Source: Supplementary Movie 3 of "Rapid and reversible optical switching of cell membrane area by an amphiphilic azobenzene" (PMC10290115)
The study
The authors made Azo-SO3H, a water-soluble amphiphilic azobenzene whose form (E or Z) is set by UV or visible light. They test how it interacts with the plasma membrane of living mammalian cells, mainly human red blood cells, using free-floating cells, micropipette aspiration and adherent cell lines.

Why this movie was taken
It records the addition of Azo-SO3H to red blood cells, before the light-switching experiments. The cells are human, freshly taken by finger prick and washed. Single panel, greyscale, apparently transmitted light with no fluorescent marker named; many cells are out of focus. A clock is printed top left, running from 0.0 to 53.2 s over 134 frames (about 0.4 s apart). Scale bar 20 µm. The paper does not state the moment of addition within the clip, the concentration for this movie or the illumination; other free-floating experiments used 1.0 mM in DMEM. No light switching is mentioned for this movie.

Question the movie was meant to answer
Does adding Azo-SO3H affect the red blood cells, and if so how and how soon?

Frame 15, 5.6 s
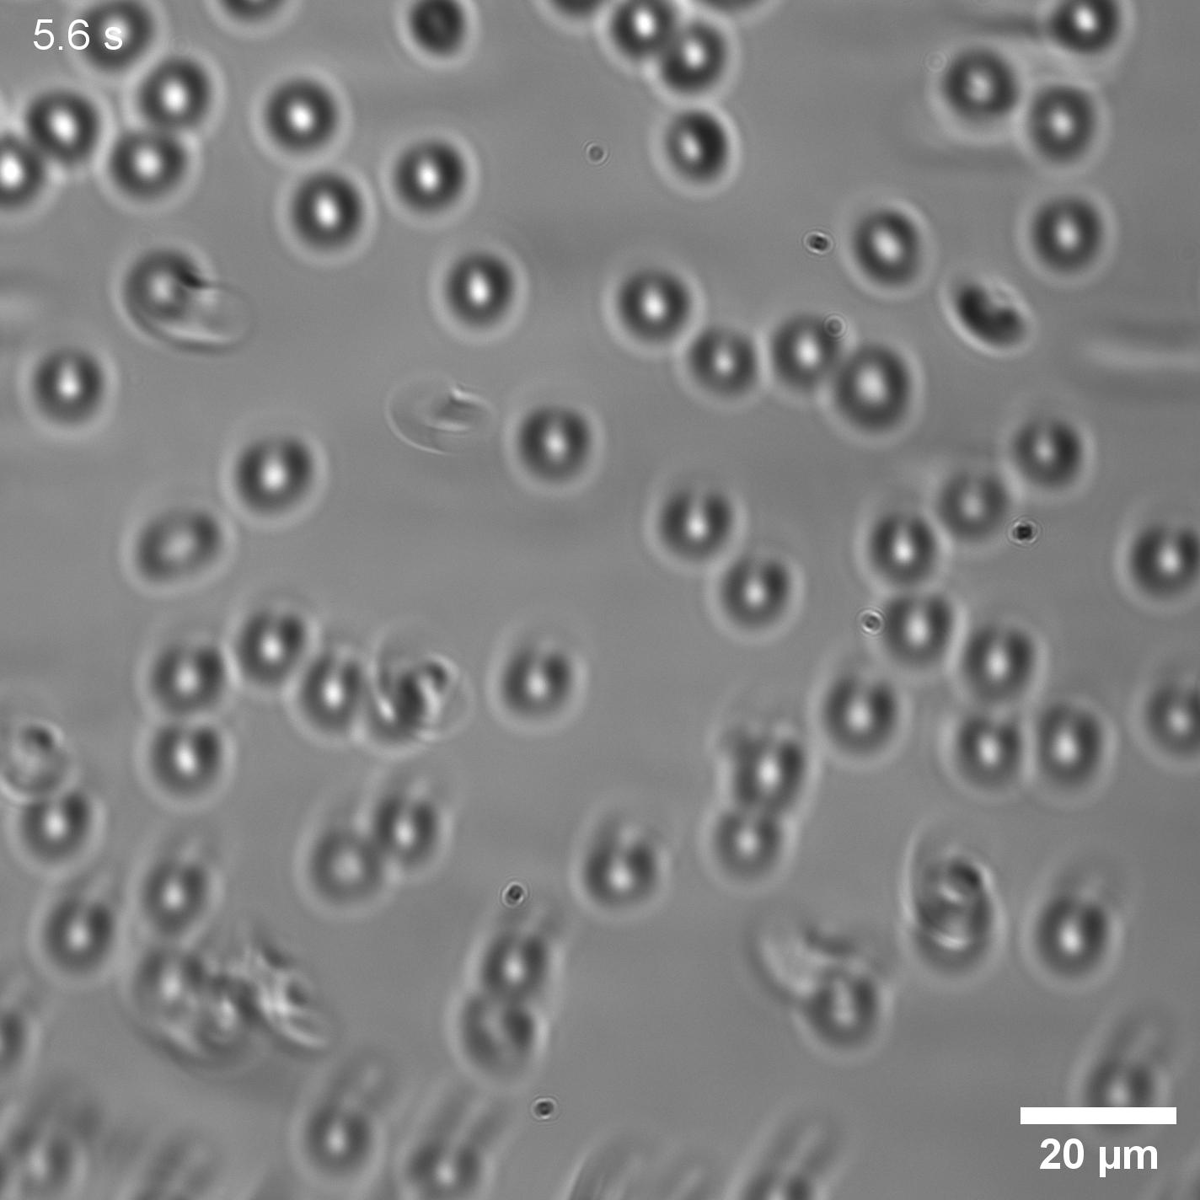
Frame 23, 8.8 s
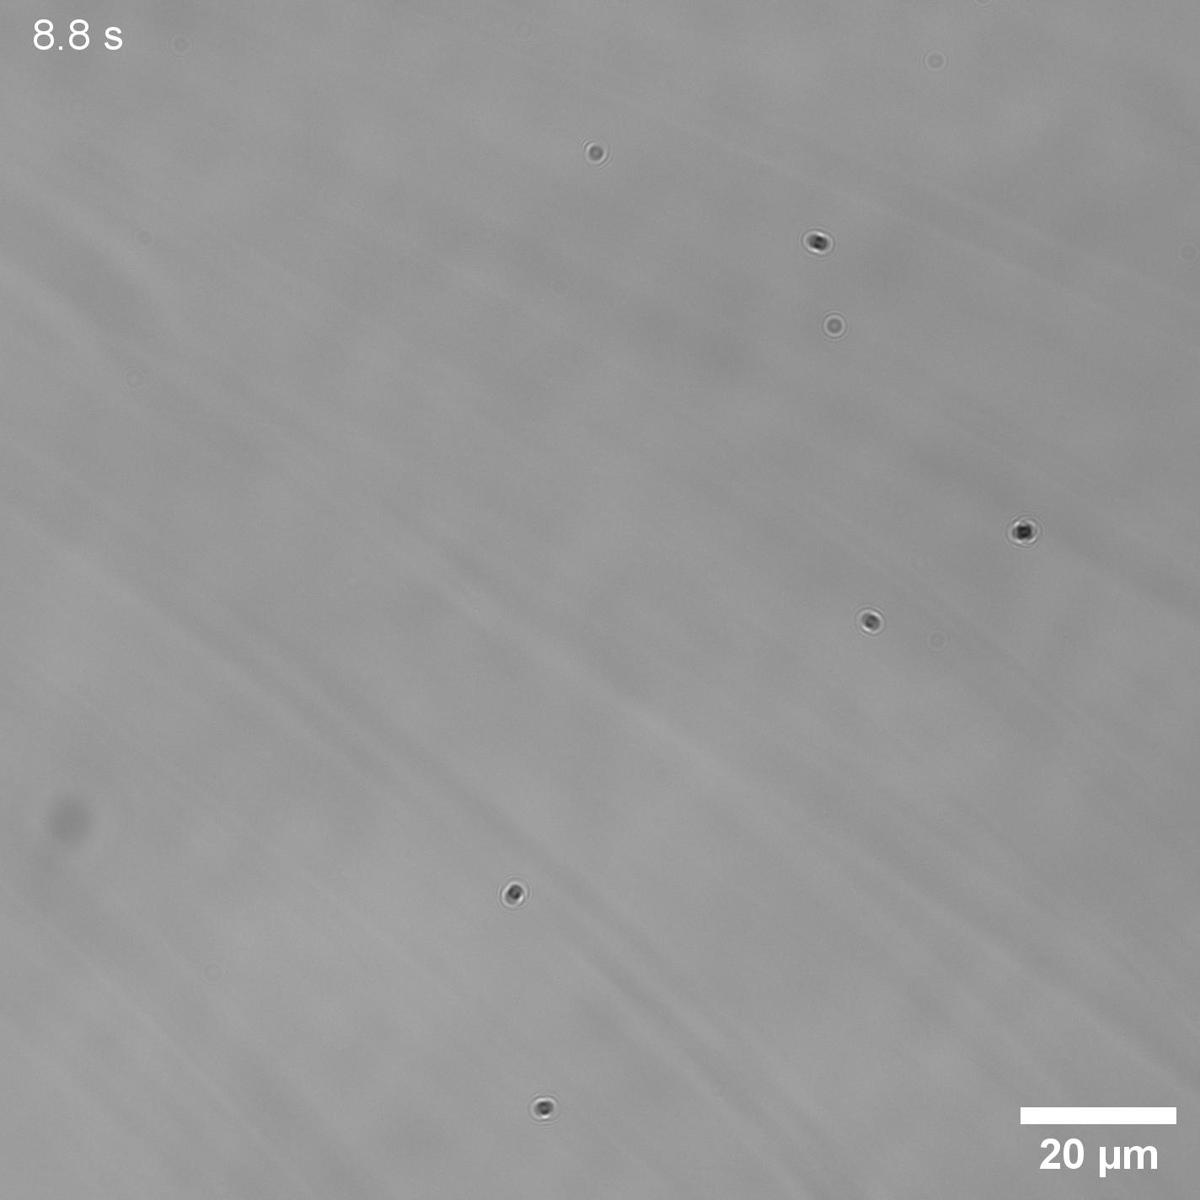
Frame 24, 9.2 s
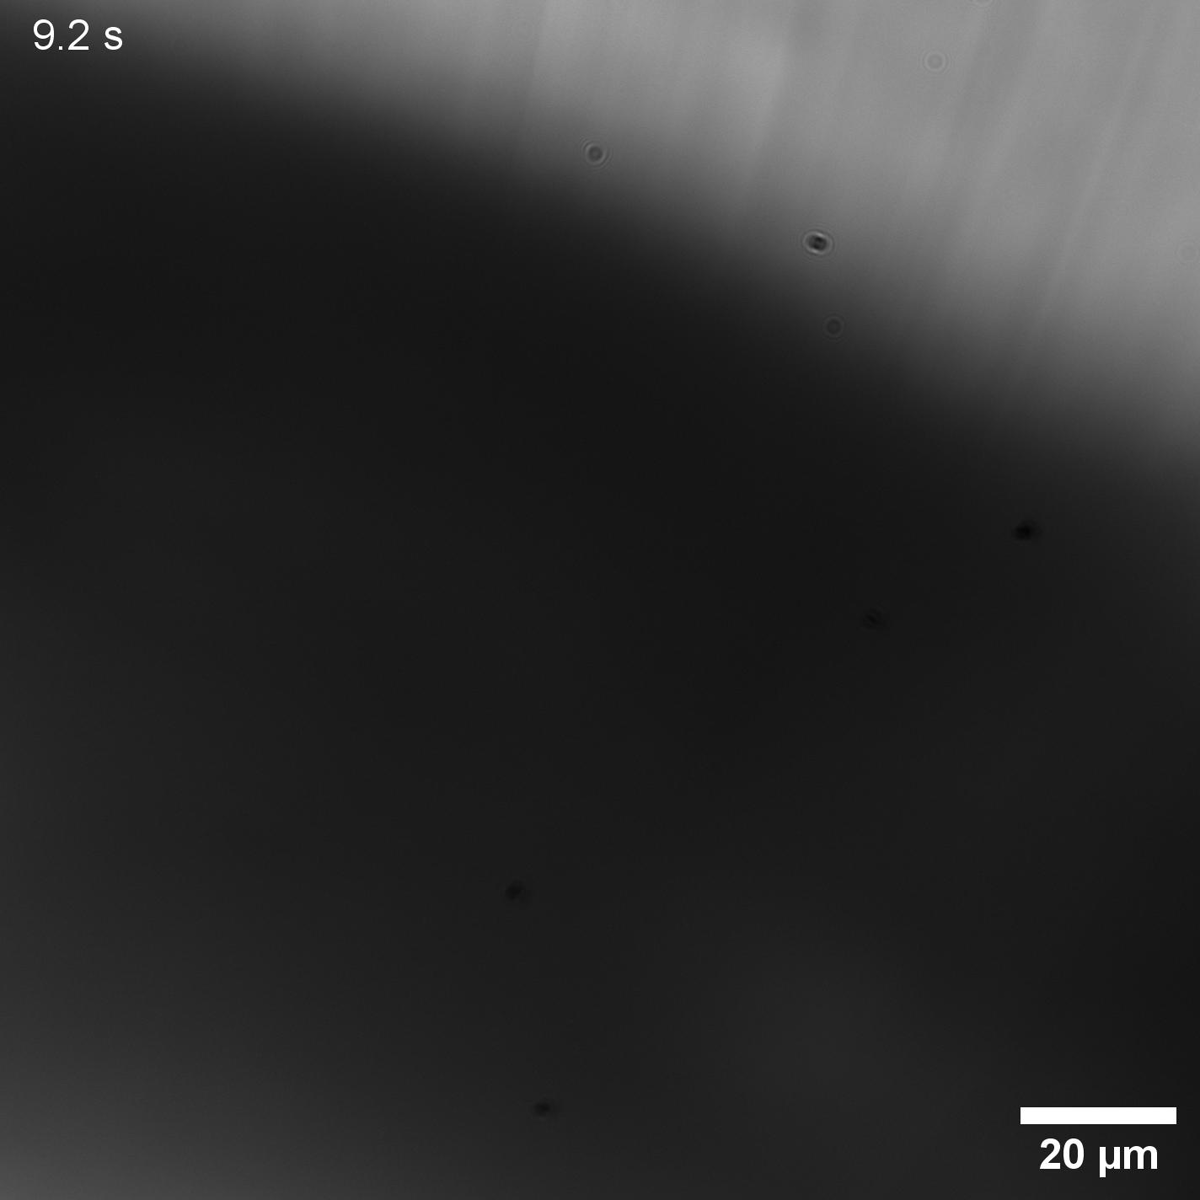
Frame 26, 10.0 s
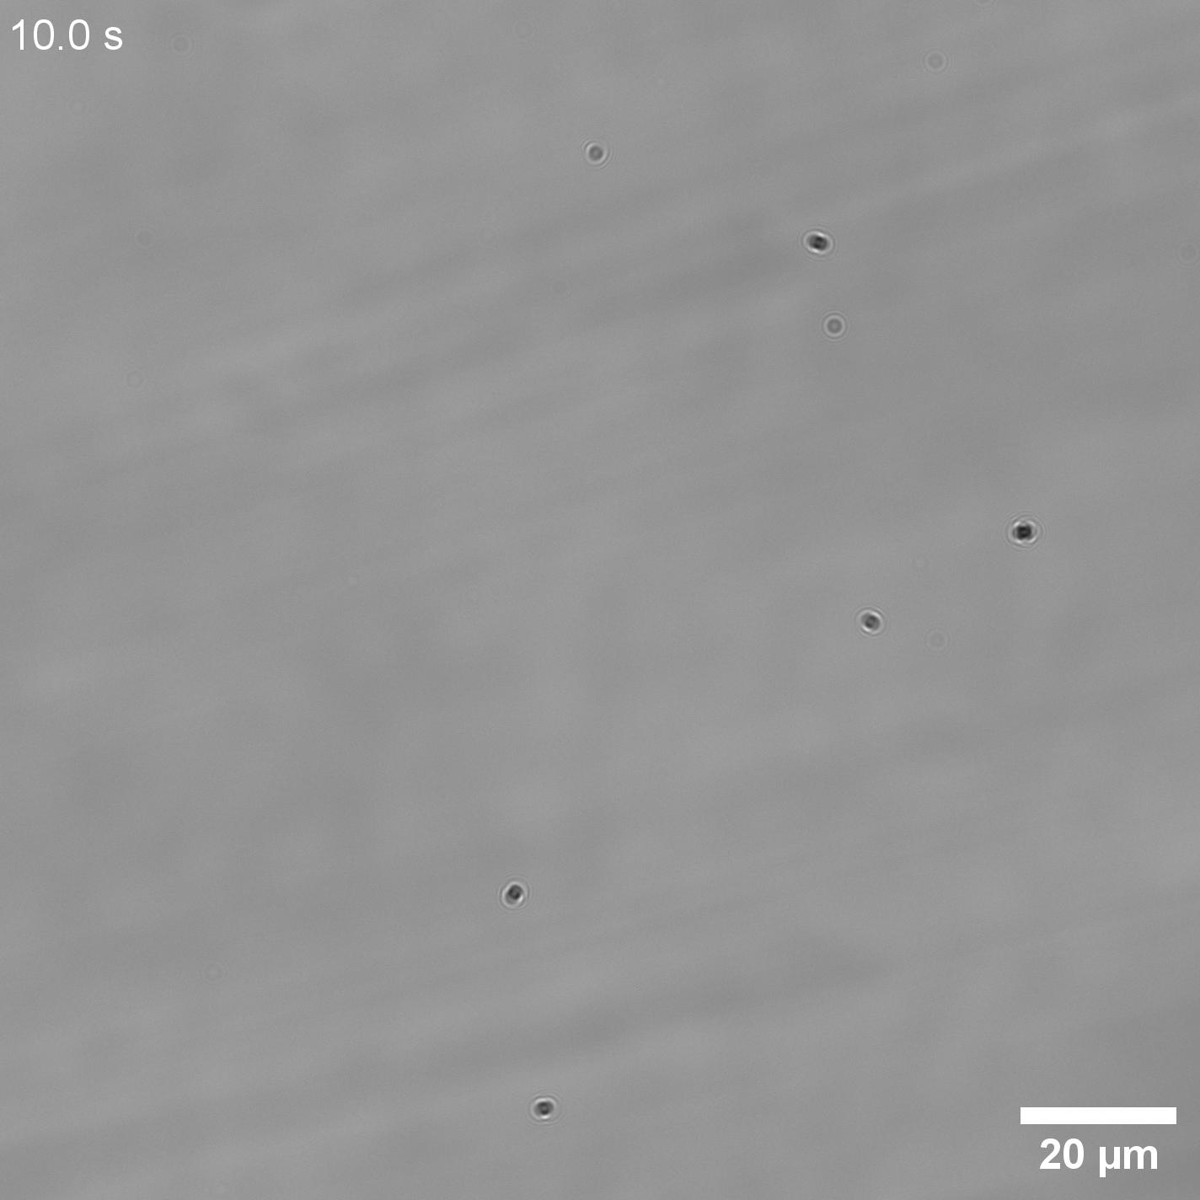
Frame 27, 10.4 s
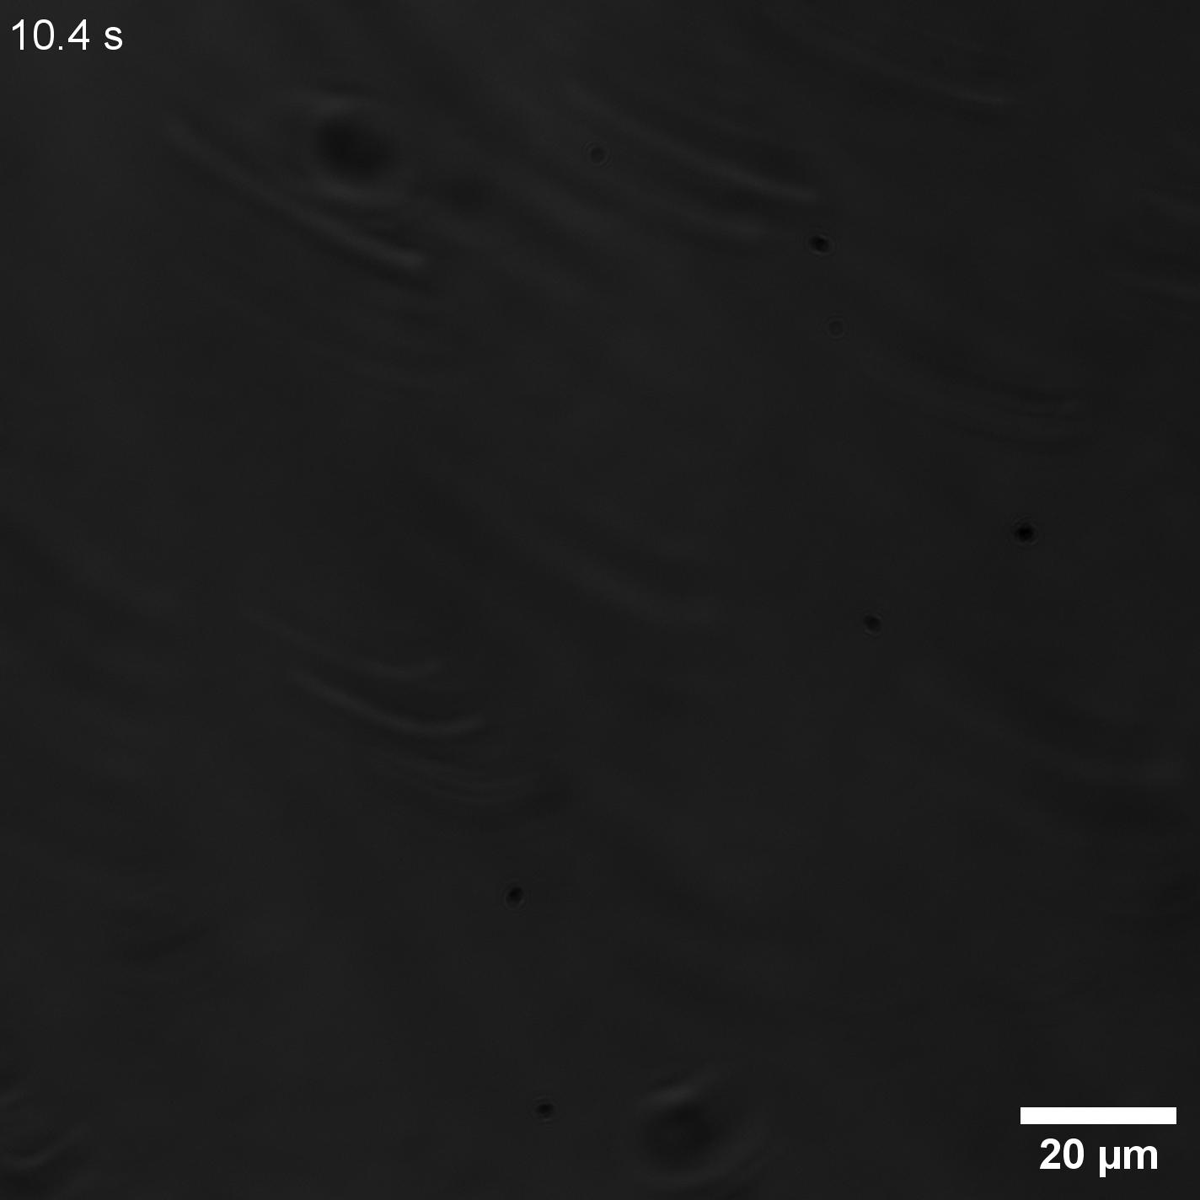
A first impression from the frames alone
Red cells go from smooth discs to spiculated echinocytes within about 6 s of the strong flow pulse. Frames: settled cells are mostly smooth discs to 5.2 s, despite flow from 2.4 s. At 6.4 s streaking cells leave smooth paired rims. At 10.4-10.8 s one cell leaves several fine parallel lines, and by 12.0 s more than one cell is densely speckled. Knowledge: amphiphiles that enter the outer leaflet expand it and crenate red cells. Inference: if Azo-SO3H arrived with the strong pulse, then mixing, insertion and skeletal deformation together take only seconds. The earlier, weaker pulse gave no response in about 3 s, so either shear alone is not enough or no compound reached the glass then. No cell is seen converting, and the before and after cells are different individuals.

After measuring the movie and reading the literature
Red cells turn spiky seconds after azobenzene addition
Smooth human red blood cells are swept away when liquid is added, and most of the sharply imaged cells seen afterwards, the first about 6 s later, are covered in spikes, which is the immediate change the paper itself says this movie shows.

Red cells crenate when the outer half of their membrane expands relative to the inner half. Supplementary Movie 3 records Azo-SO3H being added to settled human red cells. The tests that would settle cause and speed, a compound-free addition, a marker of arrival and a cell followed throughout, cannot be run on this movie.

The observation itself holds. Before the strong pulse, about 70 settled outlines of about 8.3 µm include 1-3 spiculated or speckled cells. At 5.6 s they defocus and begin to be swept off. At 6.4 s, 5 of 5 sharp streaks have smooth paired rims, as blurred discs should; blurring known echinocytes gives several strong inner lines. At 10.8 s one streak has many fine lines, and that cell stays in view, speckled, from 11.2 to 19.6 s. By 12.0 s two cells are clearly speckled and two probably so. At 46.8 s, 7 of 9 readable cells are spiculated. Those seven score 0.215-0.316 for texture, ten early discs 0.021-0.094 and the baseline echinocyte 0.253. The change is bracketed between 6.4 s and 10.8-12.0 s.

Some evidence limits it. Two of the nine late cells are pale, not clearly spiculated and score in the disc range. At 21.2 s four cells are spiculated and three are not or are ambiguous. Most later cells are out of focus. 'Whole population' is therefore not shown. Movie 4 also has incompletely crenated cells.

The cause is inferred. In Movie 1 cells in Azo-SO3H start crenated, most smooth out under UV and crenate again in visible light. The paper times that return at about 1 s in strong light, so seconds are feasible. Flow alone is unlikely because rims stay smooth in earlier and fast flow, but no red-cell control excludes it; Fig. S14 covers only adherent lines. Pre-crenated newcomers fit poorly with the low baseline. If compound came with the first weak flow at 2.4 s, the limit becomes about 9 s.

The paper already reports the result, citing this movie for an immediate change on addition, with 'erythrocyte' evidently meaning echinocyte. The nearest other paper opened, PMC10288613, follows single cells crenating in ibuprofen, with spicules seen at 44 s. Only a rough, conditional time limit is left as new. This is a confirmed, ordinary and already reported change.

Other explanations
1. Flow or pipetting alone: about 4%. For: the pulse coincides. Against: discs stay smooth in the weaker flow at 2.4-5.2 s, 5 of 5 sharp streaks are smooth in fast flow at 6.4 s, and spicules remain at 53 s. Not excluded: no buffer-only addition.
2. Other cells, already crenated, floating above or carried in: about 5%. For: the field is almost wholly replaced. Against: a baseline of about 1-3 of 70 does not fit 7 of 9.
3. Vehicle, pH, osmolarity or glass effect: about 5%; composition is not given for this movie. Against: light reverses the shape in Movie 1.
4. Focus or brightness artefact: about 1%. Spicules are resolved individually.
5. Compound came with the first weak flow at 2.4 s and acted after a delay: about 20-25%, timing only; the upper limit becomes about 9 s.

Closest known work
PMC10290115 (source, opened): same movie and same claim of an immediate disc-to-echinocyte change; what is left is only the rough bracket of about 5 s. PMC10288613 (opened) is the nearest other paper: single red cells followed in ibuprofen form spicules, seen at 44 s at 0.25 mM, diameter 7.74 to 6.69 µm at 1.5 mM, with the same bilayer-couple account; different drug, and cells are tracked there. PMC10813235 (abstract only): Yoda1 raises echinocytes alongside Ca2+ influx, a different agent. Ten searches gave no openly licensed paper timing this compound's addition.

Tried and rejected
Disc outline sizing failed on low-contrast rims and blurred segmentation inflated late cells, so no shrinkage is claimed. Streaks at 7.2-8.4 s could not separate central pallor or defocus from spicules, so timing was not tightened. Automatic peak counts did not discriminate (smooth 6.4 s streaks gave 6-9, the 10.8 s speckled streak 12, another at 8.4 s 8) because defocus fringes add peaks; streaks were judged by profile shape. The automatic candidate finder was capped at 40 and returned mostly background, so its total is not a cell count. Following the pale late cells to 53 s did not decide whether they are ghosts, unconverted discs or defocused cells.

